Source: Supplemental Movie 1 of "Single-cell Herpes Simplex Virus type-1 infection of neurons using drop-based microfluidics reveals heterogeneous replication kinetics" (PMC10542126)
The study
The authors grow individual mouse embryonic superior cervical ganglion (SCG) neurons for 7 days in Matrigel beads (microgels, about 100 µm), enclose them with HSV-1 in media-in-oil drops, and follow single cells by live imaging at different virus doses (1, 10 or 100 pfu per drop).

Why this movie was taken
It illustrates the time-lapse tracking of a microgel-cultured neuron inoculated with dual-reporter HSV-1, in drops immobilised in a DropSOAC chamber. YFP (green) is driven by an immediate-early hCMV promoter and reports viral gene expression; RFP (red) is an mCherry-VP26 capsid fusion under a late promoter. Panels, left to right: brightfield, YFP, RFP, and one labelled "Custom" (apparently the merge). Images every 15 min for 16 h; the printed clock runs 0 to 16 h, and imaging began about 1 h after inoculation. The dose is not stated for this movie. Scale bar probably 50 µm, as in the related figure.

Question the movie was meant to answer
Does either viral reporter become detectable in a single neuron in a drop, and if so when and where?

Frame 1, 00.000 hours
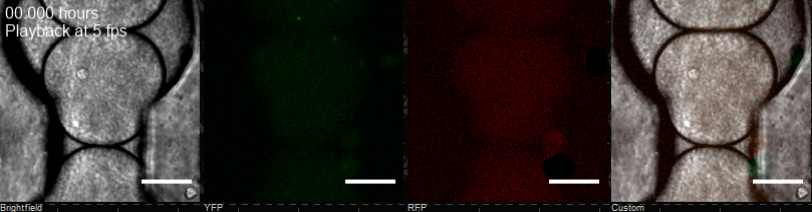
A single sympathetic neuron is confined with HSV-1 in an aqueous drop, so any infection here must start from virus sharing its compartment. Brightfield alone does not settle which structure is the neuron. One candidate soma is a rounded, refractile body of roughly 11 µm in the upper part of the central drop; another is a smaller, less distinct bright patch near the drop's lower edge. Either could instead be debris or an inclusion, because neurites, which would identify the neuron, cannot be separated from the grainy Matrigel texture.

In other work, HSV-1 binds receptors such as nectin-1, fuses with soma or axon membranes, and sends its capsid along microtubules by dynein to a nuclear pore, where the genome enters. The genome may then be transcribed or silenced, a choice that matters in neurons because they can host latency. YFP from the hCMV promoter would report that an incoming genome is being expressed; new mCherry-VP26 would report progression to late capsid production, normally after viral DNA replication begins.

About 1 h after inoculation, neither reporter marks either candidate. The faint YFP- and RFP-channel haze fills the whole drop and its neighbours, so it is probably medium or gel background. Virus may already be entering or travelling inward, but individual capsids would probably be undetectable here, so a dark cell is not evidence that it is uninfected.

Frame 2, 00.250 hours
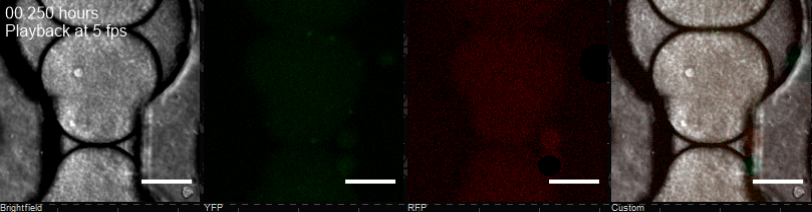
The neuron shows no sign of viral gene expression about 1.25 h after inoculation: neither YFP nor mCherry-VP26 rises above the drop-wide haze at either candidate soma. The upper body stays rounded and refractile, and the lower bright patch stays near the drop's lower edge, both moving only with their drop. This suggests that the gel holds them, though 15 minutes of stable outline says little about a cell's health.

The silence is what the timing predicts even if virus has already entered. After a genome reaches the nucleus, the hCMV promoter must be transcribed, the message translated, and YFP must fold and mature its chromophore before it can glow, which usually takes hours in other work. A few faint YFP specks lie at the drop's margin, away from both candidates. Two of them keep their places from the previous frame while others come and go, so they are probably a mixture of particles stuck at the margin and drifting ones rather than an expressing cell. Entry, transport and genome silencing therefore all remain possible.

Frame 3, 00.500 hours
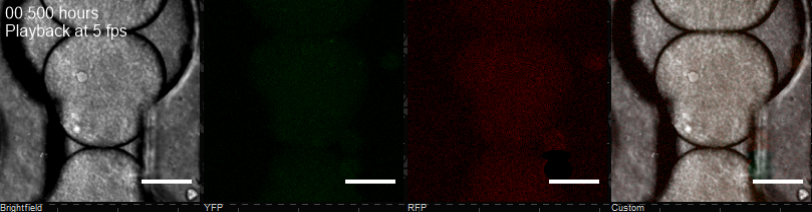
The neuron still shows no detectable viral gene expression at about 1.5 h after inoculation: neither YFP nor mCherry-VP26 stands out at either candidate soma. Faint YFP specks remain at the drop's margin in about the same places, although the brighter transient ones have gone. The persistent specks are therefore probably particles held at the drop's surface, and their steady faintness shows no accumulation that would suggest an expressing cell. The haze in the YFP channel has dimmed slightly across neighbouring drops too, so this is not a change within the neuron.

The upper body keeps its size and shifts only with its drop, consistent with the gel holding it in place. It now looks less uniformly bright, with a clearer rim, while the lower body stands out more distinctly as a compact bright spot. A small focus change could explain both, so neither is evidence of swelling or damage. Virus could be entering or its genome reaching the nucleus, but these frames cannot show either step.

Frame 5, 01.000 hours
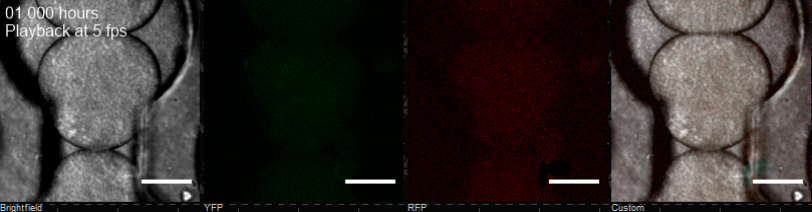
The neuron still shows no viral gene expression about 2 h after inoculation, although both candidate cell bodies change in appearance. The upper body's crisp, bright outline is only a faint ring at 0.75 h, and by 1 h its centre is slightly darker than the gel, with no swelling, fragments or relocation. The lower body stays compact but loses contrast, and the dark boundary between neighbouring drops lightens over the same half hour. A change shared by the cells and the drop edges points to a focal shift rather than to a cell response. Membrane rupture would also reduce refractility, but virus-driven lysis this early, before any reporter, would be unexpected and would not alter the drop edges.

Neither YFP nor mCherry-VP26 marks either body above the drop-wide haze. A very faint YFP speck lies at the drop's side margin in both later frames, away from both candidates, so it is probably a trapped particle. Entry and nuclear delivery could be under way, but losing focus would also make weak early YFP harder to detect.

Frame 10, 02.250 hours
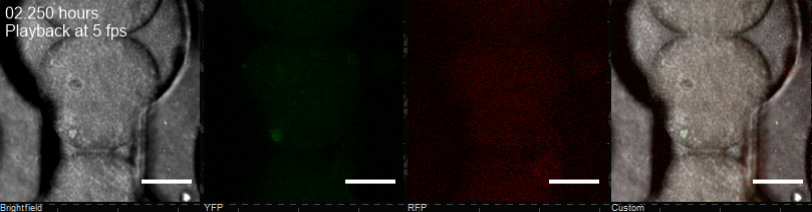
The neuron has probably begun expressing viral genes, and this picks out the compact body near the drop's lower edge as the expressing cell. YFP is barely detectable there at about 1.5 h, then brightens through 2.25 h, roughly 2.5 to 3.25 h after inoculation. The steady rise at one fixed place, while the drop-wide haze stays flat, points to YFP accumulating in a cell rather than to a drifting particle. Improving focus or autofluorescence could contribute, so continued brightening is the test.

If this is reporter, at least one genome has reached the nucleus and escaped complete silencing. The absence of mCherry-VP26 fits an early stage, since its late promoter normally needs viral DNA replication.

The upper body has returned as a darker-centred ring without YFP, which supports a focus change over lysis. It may be a second, non-expressing cell or an inclusion in the gel.

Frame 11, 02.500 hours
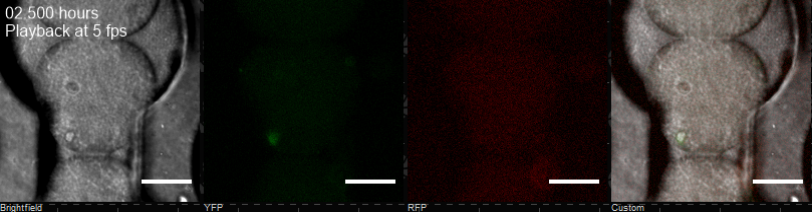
The neuron is still accumulating YFP, which strengthens the case that it is expressing viral genes about 3.5 h after inoculation. The signal over the compact body near the drop's lower edge is modestly brighter than 15 minutes ago. Improving focus is now a weaker explanation, because that body and the upper ring look equally sharp at both times. The YFP also follows the body through a small shift of the whole drop, so it belongs to this cell.

A rise like this probably reflects continuing transcription and translation, plus maturation of YFP made earlier. Autofluorescence from a stressed cell is not excluded, but it would less readily explain a steady climb confined to the YFP channel.

No mCherry-VP26 rises above the haze at this cell, so late capsid production is not yet detectable. The expressing cell keeps its compact, refractile outline, with no visible swelling or breakup, and the upper body remains YFP-negative.

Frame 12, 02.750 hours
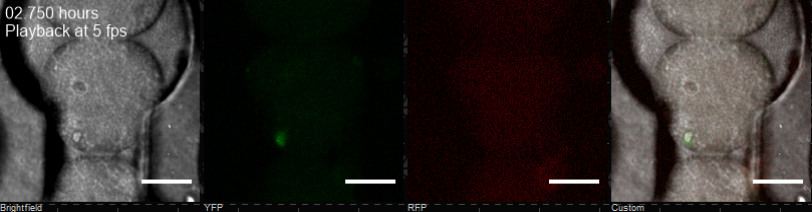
The neuron goes on building up YFP about 3.75 h after inoculation, as expected if it is still transcribing and translating from the viral genome. The signal over the compact cell near the drop's lower edge is modestly brighter than 15 minutes ago. It again moves with the cell as the whole drop shifts sideways, while the drop-wide haze does not rise with it.

YFP is seen only at the cell body. Freely diffusing YFP would also be expected to enter neurites, but they hold so little volume that weak signal there could be lost in the haze, so this does not show that neurites are absent.

The cell stays compact and refractile, about 10 µm across, with no swelling or blebbing. Expression has therefore not visibly damaged it. mCherry-VP26 remains undetectable here, so late capsid production has either not begun or is still too weak to see.

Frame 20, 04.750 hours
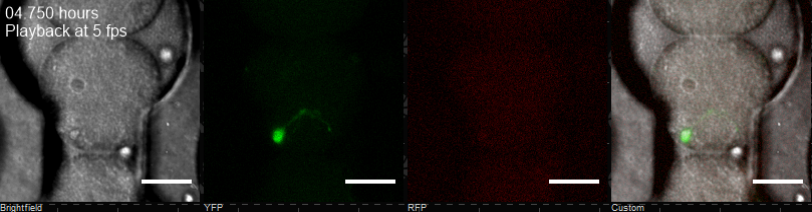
The infected neuron keeps making YFP, and enough now fills its cytoplasm to reveal a neurite, which settles the cell's identity and makes autofluorescent debris very unlikely. The soma brightens steadily through 4.75 h, about 5.75 h after inoculation. A thin process is just detectable by 3.5 to 3.75 h and arcs through the gel, with a short fork beyond its bend.

The neurite then shortens. Between about 4 and 4.5 h the far limb draws back by roughly 7 µm, its end thickens into a bright swelling, and about 60 µm of process remains. The soma and the bend keep their spacing, and YFP is rising, which should make a process look longer rather than shorter, so this is probably true withdrawal; a local tilt out of focus is less likely. In other work, neurites grow or retract in response to attractive or repulsive cues (PMC10865794). Infection, confinement or imaging stress could be the trigger here, and the movie does not separate them.

The process was probably there after a week in culture, because its whole length appears nearly at once as soluble YFP crosses the detection limit. The soma's brightfield outline has softened, but retained YFP argues against membrane rupture. No distinct mCherry-VP26 focus is visible in soma or neurite, so late capsid production is not yet shown. The upper body remains YFP-negative.

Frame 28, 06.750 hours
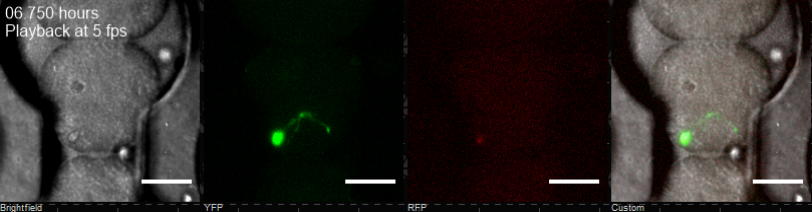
The neuron has probably entered the late phase of infection: mCherry-VP26 becomes detectable at the soma. A weak trace appears from about 5 h, but it is as broad as the YFP-filled soma and rises with it, so YFP bleed-through may account for part of it. By 6.5 to 6.75 h, about 7.5 to 7.75 h after inoculation, the signal gathers into a distinct spot smaller than the soma, which bleed-through would not readily produce. This is roughly four hours after YFP became convincing, a delay that would cover viral DNA replication, late transcription and mCherry maturation.

VP26 is known to join capsids assembling in the nucleus, so the spot may mark nuclear capsid protein, but the nucleus is not labelled and individual capsids are not resolved. Continued mCherry-VP26 rise without a matching YFP rise would strengthen the case.

The neurite brightens along the same arc and its far end now holds its place, so the earlier withdrawal there has stopped. The short fork beyond the bend draws back into the branch point by about 6 h, and a thin side branch directed back toward the soma becomes clear. The process carries no detectable mCherry-VP26, so capsid export into it is not shown. The soma stays compact and retains YFP, without visible lysis.

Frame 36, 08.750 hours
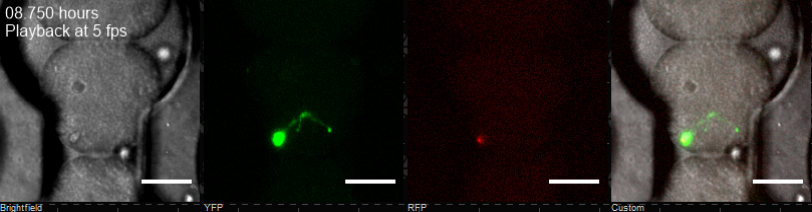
The neuron is now clearly in late viral gene expression: mCherry-VP26 accumulates at the soma, growing from a faint spot into a compact, bright focus by 8.75 h, about 9.75 h after inoculation. Its total signal roughly doubles over these two hours, whereas YFP in most of the neurite, where the display is not saturated, rises by only about 15%. The soma's YFP is clipped at the display limit and cannot be compared. The focus is smaller than the YFP-filled soma and off-centre by about 3 µm, on the side away from the neurite. Bleed-through should follow the YFP distribution, so it is now an unlikely explanation.

A likely source is VP26 collecting on capsids, or in capsid-protein clusters, within an eccentric nucleus. In other work, some tagged VP26 fusions form nuclear aggregates that often contain no capsids, and neurons are prone to this (PMC3432071). A cytoplasmic assembly site remains possible without a nuclear marker, and mCherry-VP26 does not by itself prove that infectious virus is being made.

The neurite keeps its arc and a short side branch, with no clear extension or retraction and no detectable mCherry-VP26. Sparse travelling capsids could be missed. The soma stays compact and retains YFP, so late expression proceeds without visible lysis.

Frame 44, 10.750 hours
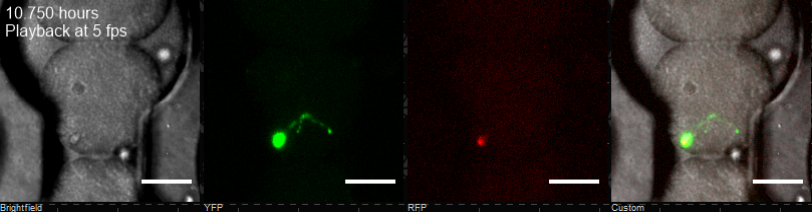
The neuron stays in the late phase and keeps adding mCherry-VP26 at the soma: its total signal rises by about half, and the focus becomes slightly broader, by 10.75 h, about 11.75 h after inoculation. It remains off-centre on the side away from the neurite, so capsid protein is still concentrating in one region, probably the nucleus, rather than filling the cell as YFP does.

The neurite's YFP has levelled off. Its arc, side branch and far spot hold their positions, and the stretch nearest the soma is as bright as two hours ago, so the process has neither emptied nor retracted. Synthesis and diffusion from the soma may now balance bleaching and protein loss; the soma's saturated YFP cannot show whether its supply has changed. One spot along the far limb has become modestly brighter than its surroundings. It could be an early varicosity or a slight focus change, and one spot is not yet evidence of degeneration.

No mCherry-VP26 is detectable along the neurite, so capsid export remains unshown. The soma stays compact and retains YFP, arguing against lysis, and the upper body remains reporter-negative.

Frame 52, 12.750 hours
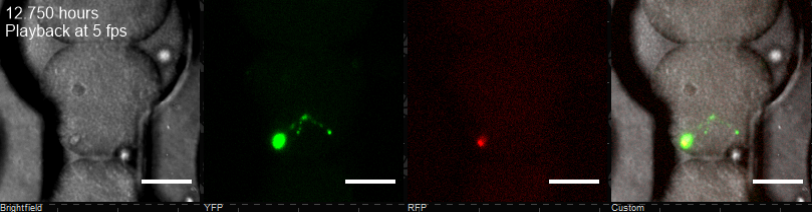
The infected neuron's neurite becomes beaded while its soma stays intact, about 13.75 h after inoculation. From about 11.75 h, YFP fades in the stretches between the beads, most clearly between the soma and the branch point and along the far limb. The branch point, side-branch tip and far spot hold their positions and stay bright, and the last two brighten slightly. Bleaching should dim beads and links alike, and the upper body's unchanged sharpness argues against a focus shift. The process is probably swelling locally and thinning between swellings, as stressed or degenerating axons do in other work. Infection could be the cause, but confinement or imaging stress could contribute, and dim links do not prove that the neurite is severed.

mCherry-VP26 remains a compact, off-centre focus at the soma, slightly larger, with a gain of about a fifth over these two hours against about half over the previous two, so its visible accumulation has slowed. The neurite's beads carry no distinct mCherry-VP26, so they are not evidence of capsids in transit. The soma retains YFP without visible lysis.

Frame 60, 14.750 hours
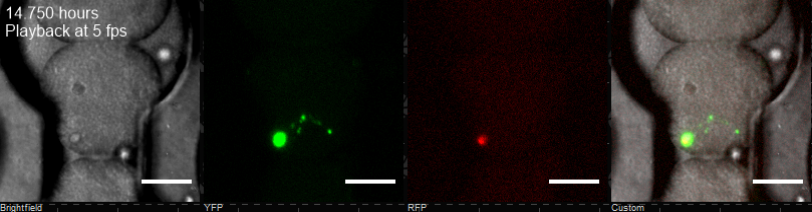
The infected neuron keeps late viral protein in an intact soma while its neurite beads further, about 15.75 h after inoculation. mCherry-VP26 stays in one compact focus on the side away from the neurite, with little further gain. Synthesis may have slowed, or loss and bleaching may now offset it. A plateau in this reporter does not show that virion assembly has stopped or that virus has been released.

The branch point condenses: by about 13.5 to 14.25 h its elongated YFP patch has drawn into a single compact bead with a brighter peak, while the adjoining stretch empties. The side branch likewise resolves into separate beads, and links near the soma and along the far limb grow fainter. Gain in the beads beside loss in the links suggests that cytoplasm is gathering into swellings rather than that YFP is simply bleaching. The far spot holds its place, so the process remains beaded without visible retraction of its end, and faint links argue against complete fragmentation.

The soma's YFP outline becomes slightly rounder, possibly through early cytoskeletal change, although a small rotation could look similar. Retained YFP still argues against lysis, and mCherry-VP26 remains undetectable in the neurite.

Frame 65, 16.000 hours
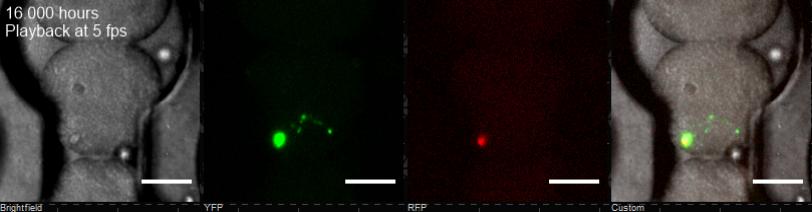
The infected neuron ends the recording, about 17 h after inoculation, with a partial and fairly sudden fall in YFP near the cell body. Between 15.25 and 15.75 h the soma's bright YFP profile narrows and its area shrinks by roughly a tenth, so the rounding seen earlier reverses. The bead nearest the soma loses about 40% of its YFP and becomes diffuse in the same half hour. The far spot, side-branch tip and mCherry-VP26 focus do not dim with them, so bleaching or a lamp change is unlikely. Shrinkage of the soma, a small shift in depth, or early leakage of soluble YFP that spares clustered mCherry-VP26 could explain this. The soma still holds most of its displayed YFP, so this is not complete lysis, but the neuron may no longer be healthy.

The unequal loss along the process suggests that YFP no longer mixes freely between the beads. The branch point and far spot persist without visible retraction. mCherry-VP26 stays compact without clear gain and remains undetectable in the neurite.

This neuron therefore did not silence infection: YFP became convincing first, then mCherry-VP26 about four hours later. Virion release remains untested, and the reporter-negative upper body could be an uninfected cell, a silenced one or an inclusion.

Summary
A mouse sympathetic neuron held in gel shares a drop with HSV-1. In other work, incoming capsids deliver the genome to the nucleus, where it is silenced or transcribed; late genes normally follow viral DNA replication. Here the neuron expresses the genome. Clock times follow; add about 1 h for time after inoculation.

No reporter is detectable at 0 to 1 h. YFP is barely detectable at about 1.5 h and convincing by 2.25 to 2.5 h in a compact soma near the drop's lower edge. From 3.5 h it reveals a neurite, probably already present, whose far end then draws back about 7 µm between 4 and 4.5 h, leaving about 60 µm; a short fork also withdraws by about 6 h. A weak soma-wide mCherry-VP26 trace from about 5 h could be partly bleed-through. A distinct mCherry-VP26 spot is present by 6.5 to 6.75 h and a bright focus by 8.75 h; its gain slows after about 10.75 h and nears a plateau after 12.75 h. Neurite YFP is steady to about 11 h. From about 11.75 h it gathers into beads while the links fade. Between 15.25 and 15.75 h the soma's YFP profile shrinks by about a tenth and the nearest bead dims. Most displayed soma YFP remains at 16 h, without complete lysis.

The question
Yes: both reporters become detectable in one neuron, in sequence. YFP comes first, convincing by 2.25 to 2.5 h in the soma, and the neurite is clear in the 4.75 h frame. mCherry-VP26 follows about four hours later, distinct by 6.5 to 6.75 h and obvious at 10.75 and 16 h, in a compact region of the soma only. The 0 and 1 h frames show neither.

The movie answers this clearly for detection and order. It answers location partly, because no nuclear marker is present and sparse capsids in the neurite could be missed. Onset times are detection times, delayed by fluorophore maturation and sensitivity, and soma YFP is clipped on display from about 6 h. One neuron at an unstated dose cannot show how often this happens, nor whether infectious virus is released.

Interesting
1. The neurite changes twice while the soma stays intact: its tips withdraw at 4 to 6 h, before a distinct mCherry-VP26 spot, and it beads from about 11.75 h. Infection may affect the process before the cell body. I am fairly confident of both changes, but not of their cause. Mock-infected neurons expressing a soluble fluorescent protein, imaged identically, plus tubulin staining, would test it.

2. mCherry-VP26 stays in one off-centre focus, away from the neurite, and slows its accumulation. It could mark capsid protein in an eccentric nucleus with little export into the neurite. In other work, tagged HSV-1 capsids travelled in hippocampal axons by about 16 h after infection (PMC3240593), but some tagged VP26 fusions aggregate in the nucleus, often without capsids (PMC3432071). The focus is clear; the nuclear location is a guess. A nuclear dye, higher-resolution imaging and electron microscopy would locate capsids, and titrating single drops would test virus production.

3. In the last 45 min YFP falls in the soma and nearest bead but not at the far spot, and mCherry-VP26 is unchanged. Soluble protein may be starting to leak, or the soma may be shrinking or shifting in depth; I am confident of the fall only. A membrane-impermeant dye and longer imaging would separate these.

4. The upper body in the same drop stays reporter-negative for all 16 h. It could be a neuron that escaped or silenced infection, a dead cell or a gel inclusion; I am unsure even that it is a cell. A viability dye, a neuronal marker and viral-genome FISH would separate these.

